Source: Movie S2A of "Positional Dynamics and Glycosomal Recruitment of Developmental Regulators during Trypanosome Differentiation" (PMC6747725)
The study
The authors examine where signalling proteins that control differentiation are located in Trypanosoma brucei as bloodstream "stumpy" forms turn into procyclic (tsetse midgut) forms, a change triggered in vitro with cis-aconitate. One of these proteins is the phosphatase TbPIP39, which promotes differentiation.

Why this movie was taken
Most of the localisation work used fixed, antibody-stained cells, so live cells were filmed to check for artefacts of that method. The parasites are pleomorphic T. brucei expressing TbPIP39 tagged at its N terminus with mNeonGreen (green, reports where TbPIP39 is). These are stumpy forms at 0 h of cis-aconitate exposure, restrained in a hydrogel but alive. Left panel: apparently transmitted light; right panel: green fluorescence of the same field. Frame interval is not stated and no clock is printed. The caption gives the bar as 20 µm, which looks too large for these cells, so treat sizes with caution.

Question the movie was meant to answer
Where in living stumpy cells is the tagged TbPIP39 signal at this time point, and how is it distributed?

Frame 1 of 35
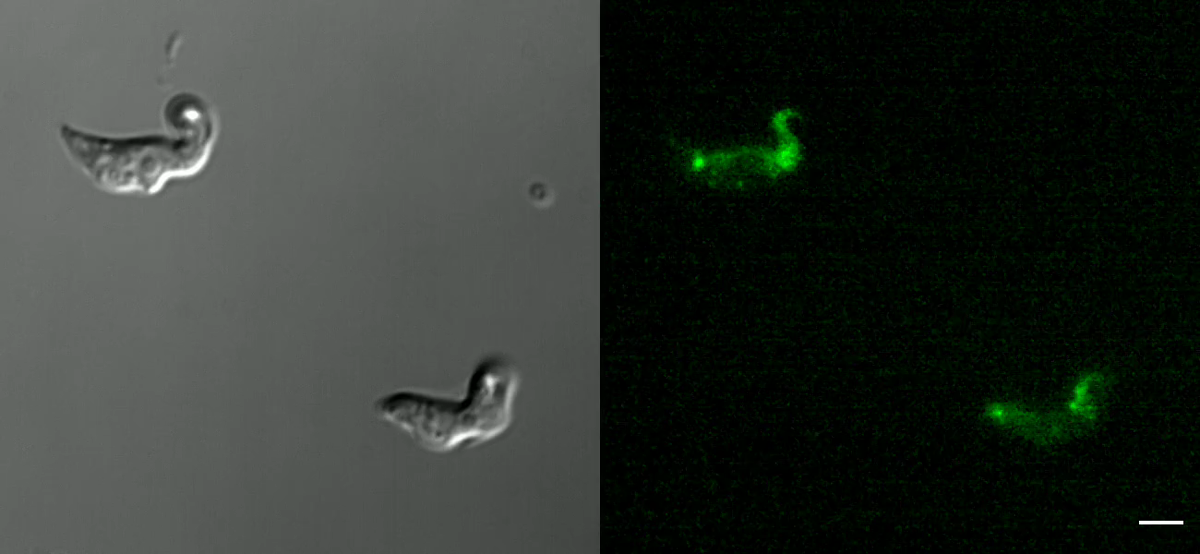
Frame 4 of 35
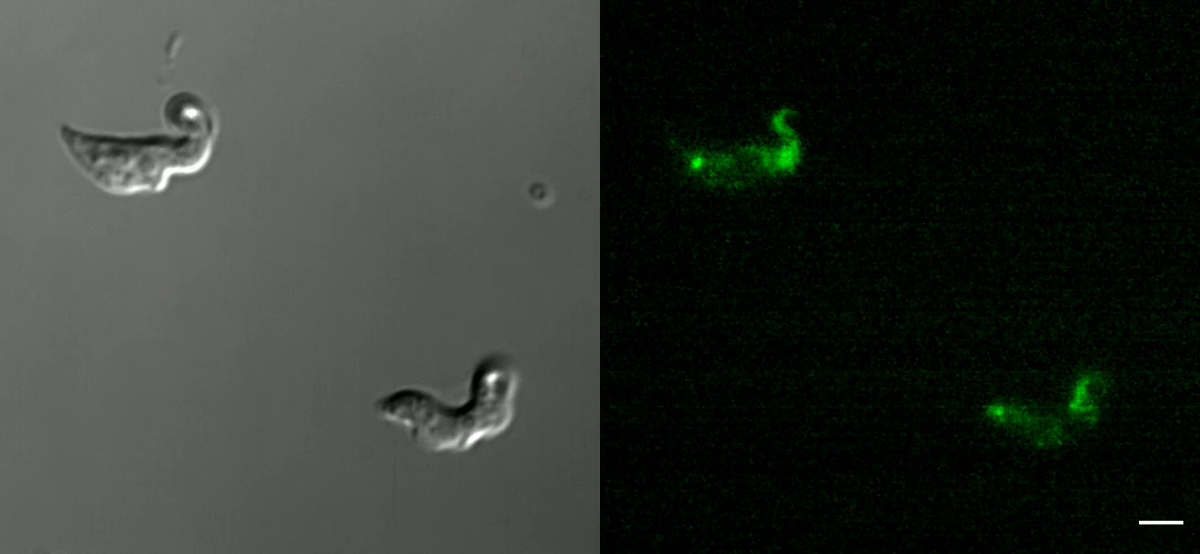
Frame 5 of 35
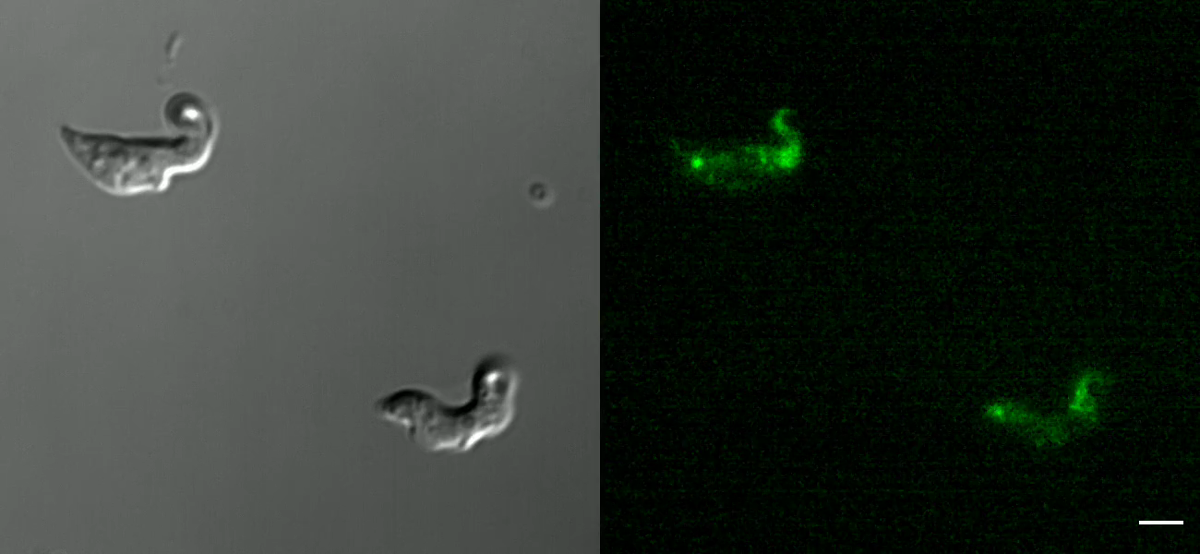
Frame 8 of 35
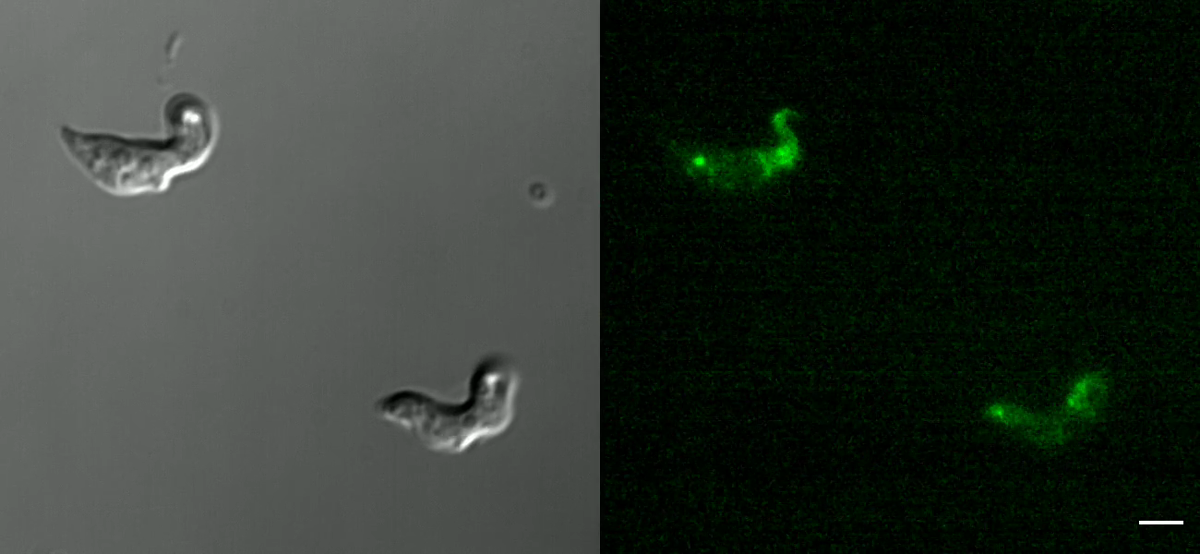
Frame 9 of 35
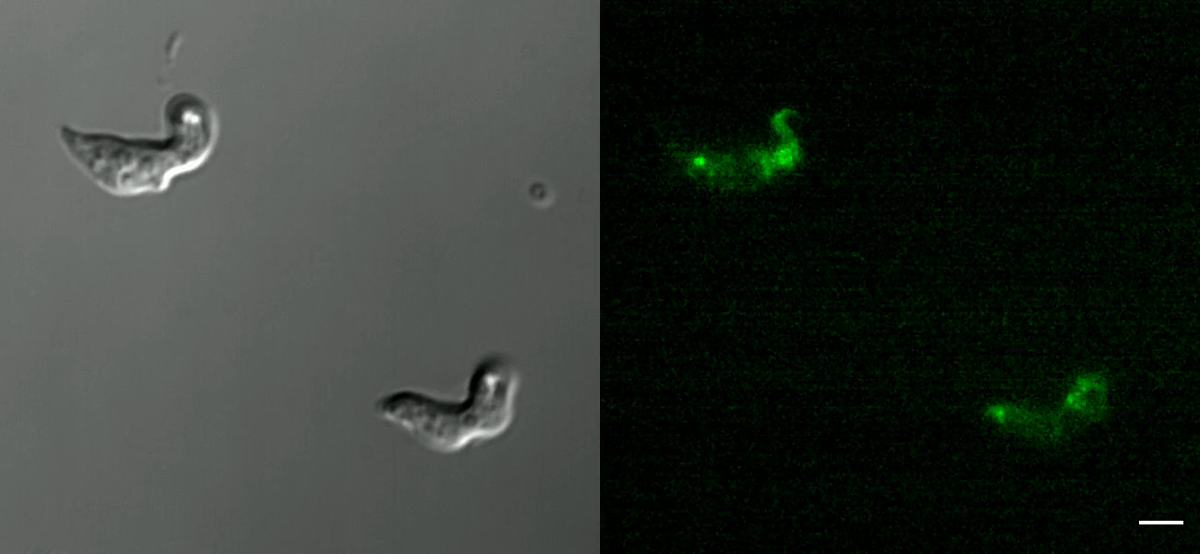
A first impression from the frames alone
A second, broad TbPIP39 enrichment at the opposite, curled end of both cells. Frames show: signal at the bend and along the narrow curl is brighter than the wider mid-body in both cells and in every posture, although its shape changes between S-curl, hook, band and core-plus-hook. Inference: stumpy cells may hold two TbPIP39 pools, a compact posterior one and a diffuse anterior one, possibly clustered glycosomes or another organelle. Overlap in a coil standing in the focal depth could still produce much of it, but a narrow curl brighter than the thick body is not easily explained by thickness alone.

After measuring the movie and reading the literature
Bright TbPIP39 bands in the stumpy anterior
In both of the two living stumpy parasites filmed at 0 h, a narrow band of tagged TbPIP39 at the curled front end is brighter than the wide middle of the cell; only in one of the two does the front clearly hold more light than its share of area, and the authors already mention such signal as "some dispersed glycosomal signal".

First, what cannot be tested: the movie has no cytosolic marker, z-stack, glycosomal label, straight cell or untagged control, so concentration cannot be cleanly separated from geometry.

TbPIP39 is a phosphatase that promotes the switch from blood to fly form. The paper places it at the flagellar pocket in stumpy cells, with entry into glycosomes after the trigger. The first reader saw a second, broad enrichment at the curled anterior.

The bright bands are there in 2 of 2 cells and 35 of 35 frames: anterior peak is 2.2-4.0x mid-body in cell A and 1.9-2.65x in B. Neck bands 12-25 px wide outshine the wider mid-body. "Broad" is not confirmed. A's anterior holds 58-67% of the light on about half the area, but B's holds 50-53% on 48-51%, and B's anterior median is below its mid-body. Distal curl bins mostly return to mid-body level after width division. The enrichment is a bend-and-neck band, with a clear area excess in 1 of 2 cells. The posterior spot is 8-10% of the light but remains the most compact feature.

Geometry probably contributes: intensity and width peak together at the bend, and A's ratio rose from about 1.5 to 2.1 as posture changed. Against geometry alone, an excess survives width division, and the share differs little between posture windows. DIC and green were phase-matched, not simultaneous; they track in A but not B.

Anterior signal occurs in 3 of 3 other movies, all after the trigger; in S2B its share swings 2-46%. At 0 h the support comes from fixed cells: anterior puncta among and beside gTIM (Fig. 4B), threads in Fig. 4A, and a weaker anterior signal than the dot in one YFP cell. Against a large pool, about 83% of 0 min cells are scored pocket only, Fig. 7B shows mainly the dot, and stumpy TbPIP39/gTIM correlation is below 0.2.

The authors already report the pool: "predominantly periflagellar pocket, though with some dispersed glycosomal signal". Fig. 9 omits it at 0 min.

Best explanation: a real anterior pool (75%) in glycosome-rich cytoplasm, brightened by folding. Organelle identity and cause are inferred. Handling before imaging could add to it, since no separate 0 h preparation is described. What remains new is a rough measurement in two cells, not a new localisation.

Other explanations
1. Overlap or thickness of a folded anterior holding cytosolic protein. FOR: intensity and width both peak at the bend; B has no area excess; both anteriors are curled in all frames. AGAINST: 12-25 px bands outshine wider body; excess after width division; uncoiled fixed cells in Fig. 4B show anterior signal. Sole cause: 20%.
2. Early relocation before imaging. FOR: Text S1 gives only the induced protocol (cis-aconitate 10 min, then 10 min spin, gel) and no separate 0 h preparation; in untriggered cells pocket-plus-glycosome scores rise from about 17% to roughly 35-45% by 30-60 min (Fig. 3A by eye). AGAINST: fixed unexposed cells already show it. Contributor: 35%.
3. Flagellum, FAZ/ER or surface pool. FOR: anterior thread-like anti-TbPIP39 in 4 of 4 untreated cells in Fig. 4A. AGAINST: antibody background is not excluded; YFP-TbPIP39 does not follow the REG9.1 line in the one 0 h cell of Fig. 7C. Main source: 15%.
4. Tag overexpression, free mNeonGreen or autofluorescence: no untagged movie, untested. About 10%.
These overlap and do not sum to 100%.

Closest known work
PMC6747725 (opened; source, nearest): same pool in the same movie, named "some dispersed glycosomal signal". Left as new: only a rough measurement (band/mid-body ratios, spot 8-10% of light) and that the signal is concentrated at the bend/neck; no new biology. 
PMC6686227 (opened, passages): says PIP39 is in glycosomes as well as cytosol, citing earlier work; procyclic cells. 
PMC3798605 (opened, passages): trafficking to the glycosome on the trigger; no live localisation in passages read. 
PMC2885665 (tried, not in the open collection): original report, untested. 
PMC3405529 (search listing only): FAZ and pocket ER, relevant to rival 3.

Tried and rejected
Saturation as cause: rejected. Overlap as sole cause: disfavoured, not excluded. My earlier wording that width division removes most of B's excess was too strong: it reduces it (bend bins 0.49-0.68 v mid-body 0.33-0.46). My earlier wording that most light is anterior is withdrawn: it holds in A (58-67%), not clearly in B (50-53% on 48-51% of area, or 0.47 by the second method). Near-constant integrated share was tested only between two posture windows per cell; per frame it spans 58-67% in A. DIC/green synchrony: A 0.93 near lag 0, B -0.08, so B's outline match is unreliable. Granules in S2A: not resolved in short averages. Cytosolic ratio, z-stack, untagged control: not available.

